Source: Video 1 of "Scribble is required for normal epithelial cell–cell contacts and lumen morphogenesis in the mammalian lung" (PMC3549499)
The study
The authors use mouse mutants, cultured embryonic lungs and dissociated-cell cultures to ask what Scrib does in lung epithelial organisation, branching and lumen formation.

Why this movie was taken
It is the control for a Scrib morpholino knockdown movie. Intact E11.5 lungs from transgenic mice expressing GFP from the β-actin promoter were cultured for 48 h with control morpholino (15 µM), then imaged live on a Zeiss LSM 510 confocal microscope. The signal, shown in grey, is GFP; it is not specific to one cell type or junction. The paper analyses the distal epithelium of forming buds. Two panels show the same field: left, the less processed image; right, a smoothed version with red marks, probably computer-detected spots for tracking (our inference; the caption does not explain them). Images were taken every 4 min over a stated 24 h; the file has about 260 frames, so it may not cover all of it. No clock or scale bar.

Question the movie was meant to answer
How do cells in the cultured lung move over time, in what directions, and how do their positions relative to neighbouring cells compare from start to end?

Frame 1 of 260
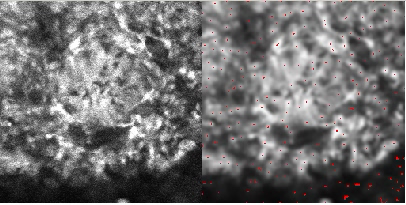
An embryonic mouse lung grows by extending epithelial tubes into mesenchyme, and this explant has been doing so for 48 h in culture. In such lungs, distal bud cells form a tightly joined, polarised epithelium around a lumen. They divide and shift within the sheet while fluid pressure, basement membrane and mesenchymal signals such as FGF10 shape the bud. Scrib is known from other epithelia to help organise polarity and junctions. Control morpholino should leave it intact, so this lung sets the baseline for how far cells travel, in which directions, and whether they keep their neighbours.

At the start, a compact, rounded mass of closely packed cells, probably a distal bud, sits within looser tissue that is probably mesenchyme. Because every cell type can express the GFP, this identification rests on packing and shape. No clear lumen shows within the mass; the optical section may graze the bud wall, or the lumen may be narrow. Beneath the bud lies a GFP-poor gap edged by a thin, stretched cell process; it could be a vessel, an extracellular space or dimly expressing cells. Beyond a rim of tissue, the lung ends at the medium, where the detected spots must be mostly noise. One frame cannot yet show movement.

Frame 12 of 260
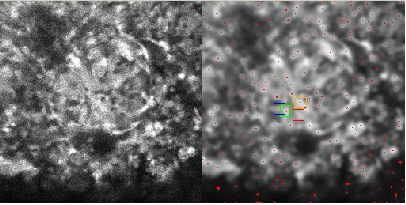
Over this first stretch, roughly 45 minutes by the stated interval, the bud is mostly carried with its surroundings. The bud, the mesenchyme deep to it and the rim near the lung's edge all shift toward that edge by about a third to half a tracking box, so sample drift or bulk movement of the explant explains most of it. The bud's lower border moves slightly further than this, bulging outward, and surrounding tissue fills the far side of the GFP-poor gap, leaving a smaller, rounder space. Bud growth, luminal pressure or mesenchymal movement could cause that small excess, and a focus shift could mimic it. A second gap beside the bud's upper flank stays open.

Thin, bright elongated cells or processes now follow the bud's curve, including one along the bud side of that second gap and the one first described as edging the lower gap. They are probably flattened mesenchymal or endothelial cells hugging the basal surface; non-specific GFP cannot distinguish these.

Coloured boxes now mark four chosen cells in the lower bud, two of them so close that their boxes overlap. They move by less than half a box, at the pace of the tissue around them, and stay clustered. This is consistent with cohesive epithelium, though too short to establish neighbour retention.

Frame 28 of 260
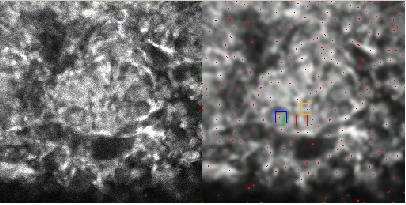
The bud's cells keep advancing toward the border facing the GFP-poor gap, and that border changes from curved to nearly straight. All four tracked cells shift that way by roughly half a box over about an hour. The mesenchyme deep to the bud moves about four-fifths as far in the same direction, and all of it also slips sideways by about a third of a box, so most of the motion is probably the explant carrying its cells.

Neighbour spacing changes slightly. The two tracked cells whose boxes overlapped move apart until the boxes sit side by side, and the cluster widens a little without any cell changing places. Gentle stretching of the sheet could do this, as could the tracker settling on the two cells.

The gap reopens into a broader, sharp-edged space, so its earlier narrowing was not the start of steady closure. A thin bright layer spans its bud side and, late in the interval, a small cleft separates part of it from the bud. This favours a separate flattened cell, probably mesenchymal or endothelial, over an epithelial edge. Tension in this layer or fluid in the gap might flatten the border; a focus shift could contribute.

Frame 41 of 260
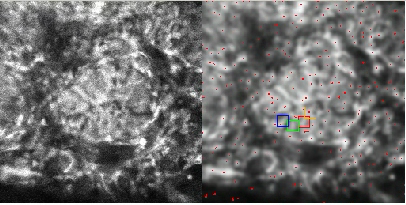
The bud's cells keep moving toward the gap, but the motion is no longer uniform across the explant. Over about 50 minutes the bud shifts by nearly half a box and the tissue near the lung's edge almost as far, while the mesenchyme deep to the bud moves less than half that distance. Rigid sample drift cannot produce this difference, so the tissue between is probably lengthening, through growth, spreading of the explant's margin or tilting. The gap shifts with the bud and becomes somewhat shallower.

All four tracked cells shift toward the gap, by different amounts, and keep their places beside one another.

Inside the bud, narrow dark and bright bands come to radiate from a central region, consistent with wedge-shaped columnar cells around a narrow or out-of-plane lumen. A small focus change may have revealed this arrangement rather than cells newly forming it.

At one end of the flattened layer, a broad bright patch condenses into a round body, possibly a cell rounding up. No division is visible.

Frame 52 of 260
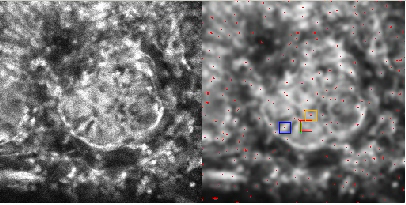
The bud rounds up again: over about 45 minutes its flat border becomes a smooth convex curve, so the earlier flattening was temporary. The bud front and the GFP-poor gap both shift toward the lung's edge, and tissue near that edge moves nearly twice as far as the deep mesenchyme, so the explant is still lengthening in this direction while it carries the bud. Growth, luminal pressure or eased tension in the flattened layer could each restore the curve.

A thin bright rim appears first along one lower flank, then joins the bright crescent on the other. It may be flattened mesenchymal cells wrapping the bud, or the epithelium's basal edge. Interior slits perpendicular to this border also sharpen, supporting columnar cells arranged radially, though a focus shift toward mid-bud could reveal both.

The round body shrinks and merges with the layer without visible daughters, suggesting respreading or loss from the plane.

All four tracked cells keep their order and stay about one box apart from their nearest neighbours.

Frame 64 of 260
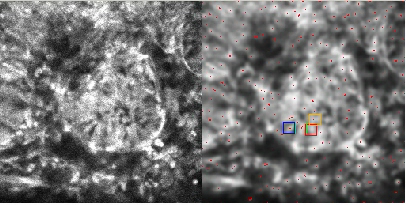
The bud front flattens again as GFP-poor space shifts around it. The curve straightens over roughly the first 25-30 minutes, while space opens beneath one lower flank and the original gap becomes shallower and partly fills with dim signal. Fluid redistribution, mesenchymal rearrangement or tension in the covering layer could do this. The thin rim disappears from that flank and later becomes patchy along the front, so a focus shift may contribute. Repeated rounding and flattening suggests a deformable bud, not steady outgrowth.

Inside, the radial slits persist, supporting a stable columnar arrangement. The tracked cells move about a third to half a box and keep their order. They now travel at least as far sideways as toward the lung's edge, as does the bud around them, so they are probably mostly carried by it. The deeper mesenchyme moves about half as far.

Late on, small bright round bodies appear outside the bud's corner, possibly rounded, blebbing or dying mesenchymal cells.

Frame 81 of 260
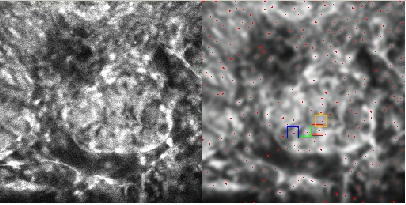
The bud and its mesenchyme separate more clearly over this interval of about 68 minutes. GFP-poor space spreads along the bud front and around both lower flanks, while thin cells or processes line its far side. Fluid entering the space, mesenchymal retraction or a focus shift could each do this.

At the bud's corner, the bright bodies draw away from the epithelium, and thin strands later span the space there. This favours motile or stretched mesenchymal cells over the dying cells I suggested, though not every body can be followed. A small notch beside this corner smooths out as the bud's rim becomes nearly continuous, consistent with a cohesive epithelium.

The front barely advances, so movement toward the lung's edge is slowing. The sideways shift continues: the bud moves by just under half a box, and the tracked cells do so on average, keeping their order. The deep mesenchyme moves only about a fifth as far, so the bud is sliding relative to it and drift alone is not enough. Beside the tracked cells, a darker rounded domain sharpens, perhaps a group of cells or part of a lumen.

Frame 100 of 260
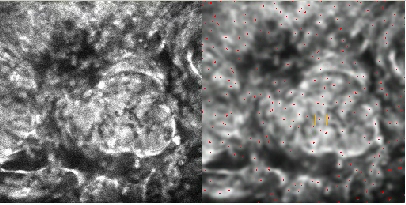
The bud acquires a clearer outline on its inner side while its interior stays almost in place. Over about 75 minutes a bright arc emerges along the edge facing deeper lung tissue, underlined by a thin dark seam. It is probably the epithelium's basal boundary or a flattened mesenchymal layer capping it. Because the rim on one lower flank meanwhile sharpens, breaks up and fades, a tilt or focus change may be revealing one edge and losing another.

The bud now looks like a large rounded compartment beside a dimmer lobe, separated by a notch. This could be early cleft formation or two parts of the epithelium lying at different depths.

In the mesenchyme, a second GFP-poor space opens toward the neighbouring tissue. A narrow bridge of tissue separates it from the first, while dim cells or processes refill part of the space near the bud's corner, so the separation is not uniform.

The bud no longer moves toward the lung's edge, and its sideways carriage slows to about a fifth of a box. The tracked cells, while visible, move up to a third of a box and keep their order, supporting cohesion. The darker domain now shows cell-like texture, making an open lumen there less likely.

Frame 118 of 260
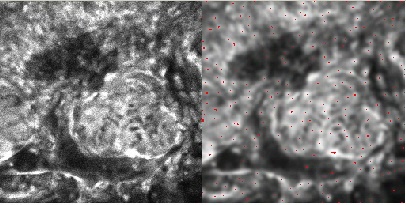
The bud now reads as one broad, rounded epithelial compartment rather than two. Over about 72 minutes the dimmer lobe brightens to match its neighbour and the notch along the front fills out. From roughly the middle of the interval a thin bright rim appears on the lobe's outer flank, then sharpens and curves toward the front. This rim is probably the basal epithelial edge or a flattened mesenchymal cell against it. The smooth outline weakens the early-cleft idea and favours my alternative, that the two parts lay at different depths, although real rounding by growth or luminal pressure could contribute.

GFP-poor space spreads up this flank as the rim appears, so bud and mesenchyme look more separated there. Meanwhile the inner arc becomes fainter and splits into several concentric lines, consistent with a tilting or shifting section.

The front advances only slightly. The rounded darker domain briefly deepens, then fades, leaving no sustained lumen. The box outlines disappear within about 12 minutes, but cell-sized patches of GFP texture in the bud can still be followed, and adjacent patches stay together. This argues against large-scale slipping, though single-cell swaps could escape notice.

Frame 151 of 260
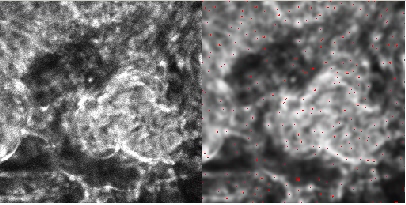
A second compact, rounded mass emerges beside the bud, probably a neighbouring epithelial bud, and the mesenchyme between them is reduced to a narrower band. Over about 130 minutes the neighbour gains a smooth bright border, while the first bud's facing flank spreads toward it and loses its thin rim. Growth could bring them together, but the neighbour's border appears within about 45 minutes, so a shifting focal plane probably contributes.

Beneath this band, the two GFP-poor spaces join as the tissue bridge between them retracts or leaves the plane. A thin process later stretches from the neighbour's edge toward the band, consistent with a mesenchymal or endothelial cell spanning the gap.

The bud's single rounded outline did not last: a notch separates its inner and flank lobes, and late on a small indentation forms in the front, where a bright thin layer meets it. This revives early clefting as a possibility, though depth could still explain it. The radial slits fade, and the front barely advances. Inside the bud, adjacent cell-sized patches of texture stay together, so no large-scale cell slipping accompanies these shape changes.

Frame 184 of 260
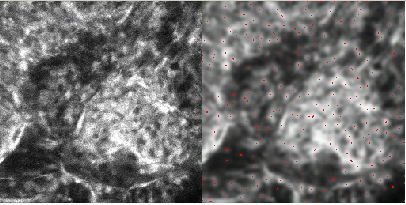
The bud front now folds inward, making early clefting the stronger reading. The small indentation persists, widens and deepens by about one cell spacing over about 130 minutes into an arch between two lobes, while the rest of the bud stays nearly in place. A bright band lines mainly one side of it, and dim tissue occupies the recess, consistent with mesenchyme following the fold. In other work, tip cells of mouse lung buds move out faster than cells at the forming cleft (PMC6156511). Smooth muscle gathers in clefts of human fetal lung, but in mouse its differentiation seems dispensable for branching (reviewed in PMC8239290). Non-specific GFP cannot show whether this band is muscle, compressed epithelium or another flattened cell, and a changing section could still exaggerate the depth.

Inside, dark cell-sized spots replace the radial slits, so the section probably now cuts the epithelium more face-on; no sustained lumen appears. Adjacent patches of the bud's texture nearly all stay together.

The neighbouring bud's border straightens and GFP-poor space widens between the two, so their earlier approach did not continue. Dim cells fill much of the space on the buds' inner side, probably by mesenchymal movement or focus change.

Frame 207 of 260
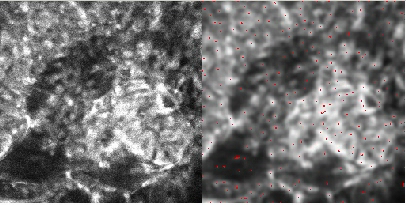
The fold in the bud front persists over about 92 minutes, but its apex stays nearly in place, so the cleft is being held, or widening slightly, more than advancing inward. The flank lobe brightens and bulges toward the gap within about the first half hour, and bright tissue now lines both sides of the recess. This fits two lobes growing around a restrained point, though a shifting section could also bring the flank lobe into view.

That lobe's thin rim disappears early and its outline becomes ragged, while dim space spreads along its inner flank. The section is probably leaving the smooth basal surface there; loosening epithelium is less likely, since adjacent patches of texture inside the bud still stay together.

The neighbouring bud's straight border rounds, then draws into a bright point that persists. A mesenchymal cell attached there might be pulling on it. Across the gap, a thin layer becomes nearly continuous, then breaks into strands meeting at bright nodes, consistent with stretched mesenchymal or endothelial cells. No sustained lumen appears.

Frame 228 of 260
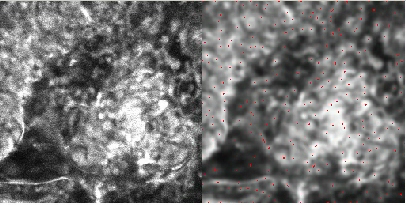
The neighbouring bud loses its pointed corner and rounds out, as if a local pull on it had been released. A bright arm reaches from the point into the mesenchyme for the first 55 minutes or so. Within the next 15 minutes the point disappears, leaving a smooth convex border with a thin rim. This fits the attached mesenchymal cell I suggested letting go, though the arm could simply have left the plane.

The first bud's fold narrows and partly fills with dim tissue, while its apex stays nearly in place, so the cleft is still held but no longer widening. The bright band along it breaks up, while the flank lobe gains a rounded lower end. Lobe growth could be closing the recess, but a shifting section could do the same.

Inward of the fold, the bud's core brightens by about 14%, against about 3% across the whole field. Cells may be packing more densely there, or the section may be entering brighter tissue; the GFP cannot tell these apart.

Across the gap, the thin layer becomes continuous beneath the neighbouring bud, while strands below the first bud fade and dim tissue fills the space. No sustained lumen appears, and adjacent patches of the bud's texture stay together.

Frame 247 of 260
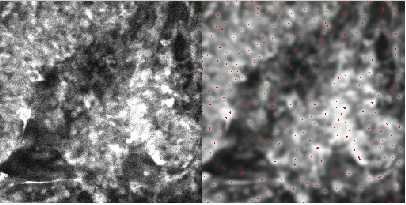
The fold in the bud front opens again, so the lobes were not closing the recess as I suggested. Over about 76 minutes the recess darkens and widens mainly toward the lobe farther from the neighbouring bud, and its apex moves inward by a little under one cell spacing. In the second half, the bright patch at that lobe's tip becomes the end of a thick band running up toward the apex. This fits a stretched mesenchymal cell or compressed epithelium lining a real cleft. The recess has narrowed and widened again around nearly the same apex, so a lasting local restraint is plausible, although a section moving back and forth in depth could do the same.

The neighbouring bud's smooth border holds for about half an hour, then regains a bright tuft with a process reaching into the gap. Its release was therefore temporary, or another mesenchymal cell has attached. The flank lobe also develops a bright corner facing the gap, while dim tissue fills the gap's upper part and leaves it shallower. No sustained lumen appears, and adjacent patches of the bud's texture stay together.

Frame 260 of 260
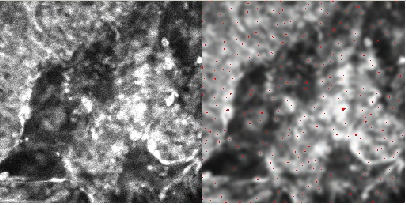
The lobe on the far side of the recess becomes a smooth, separately bounded unit, strengthening the case for a real cleft. Over about 52 minutes, the thick band I described thins and extends into a nearly continuous rim around the lobe's convex front, most of it within the first half hour. This favours a basal epithelial edge or flattened covering cell over a band confined to the cleft. The recess persists with its apex nearly in place, though a focus shift could still sharpen the rim. The flank lobe, by contrast, stays ragged and poorly bounded.

Beside the neighbouring bud, the bright tuft spreads into a thin layer along the border, suggesting that a mesenchymal cell has flattened there. The space between the buds darkens and widens upward, so their separation resumes.

The movie ends with a bud whose outline remodelled repeatedly after an early advance made largely together with the surrounding tissue. The four tracked cells kept their order, and texture patches about a cell apart mostly stayed together from stage to stage. Few patches can be followed from first frame to last, so retention of individual neighbours over the whole movie remains unresolved.

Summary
In embryonic lung, a polarised epithelium grows and folds against basement membrane and mesenchyme. Here, GFP in all tissues shows a compact mass, probably a distal bud, in looser mesenchyme. Times assume 4 min per frame.

Over the first 5 h or so, the bud and its tracked cells moved toward the lung's edge by about two box widths, as its border flattened, rounded (frame 52) and flattened again. At first all the tissue shifted almost equally, as drift would. From about 2 to 5 h the tissue nearer the edge and the bud outran the deep mesenchyme, so the explant also lengthened or tilted. A steady sideways shift, largely shared with the deep tissue, continued to the end. Radial slits suggested columnar cells. From about 4 to 8 h, the advance slowed, GFP-poor space spread around the bud, and a smooth inner boundary appeared (frame 100). By 10 h a neighbouring bud lay close by, but the two later separated. From about 10 to 17 h, a recess formed in the front, narrowed near 15 h while the bud's core brightened, and opened again, leaving a smoothly rimmed lobe beside it (frame 260). Focus changes could explain part of the remodelling. No sustained lumen appeared.

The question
The movie answers most of this. The bud's cells moved together, first toward the lung's edge and sideways, then mainly sideways. Roughly 60% of the edgeward movement in the first 5 h was shared with the deep mesenchyme. The four marked cells kept their order until their boxes vanished at about 6.5 h, while the two farthest apart drew away from each other by about half a box. Apparent overlaps and jumps of boxes come from incompletely drawn outlines, except for two boxes that overlapped at the start. After that, cell-sized patches of GFP texture can be followed for one to two hours at a time, and almost all adjacent patches stayed together. This supports cohesive movement without large-scale slipping. Single-cell swaps could escape, and too few patches survive from first to last frame to compare every neighbour. In the companion Scrib knockdown movie, at least two marked cells change places, one passing the other. With one movie each and hand-chosen cells, that contrast is suggestive only.

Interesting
1. The recess narrowed and reopened with its apex staying within about one cell spacing (frames 184–260). A local mesenchymal or matrix restraint could hold a cleft there. Confidence is moderate for a recess, low for its cause. Z-stacks with epithelial and smooth-muscle reporters, plus ablation of the lining band, would test this.

2. The neighbouring bud's border drew into a point, rounded within about 15 min, then regained a bright tuft (frames 207–247). Mesenchymal cells may attach, pull and release. Confidence is low, since the process could simply leave the plane. Mosaic membrane labelling, laser cutting and myosin inhibition would test for tension.

3. GFP-poor spaces around the buds opened, joined and partly refilled over hours (frames 64–260). They could be fluid, matrix, vessels or dimly expressing cells, and could ease bud reshaping. Confidence is moderate that they change, low about what they are. A fluorescent dextran, with matrix and endothelial labels in three dimensions, would distinguish these.

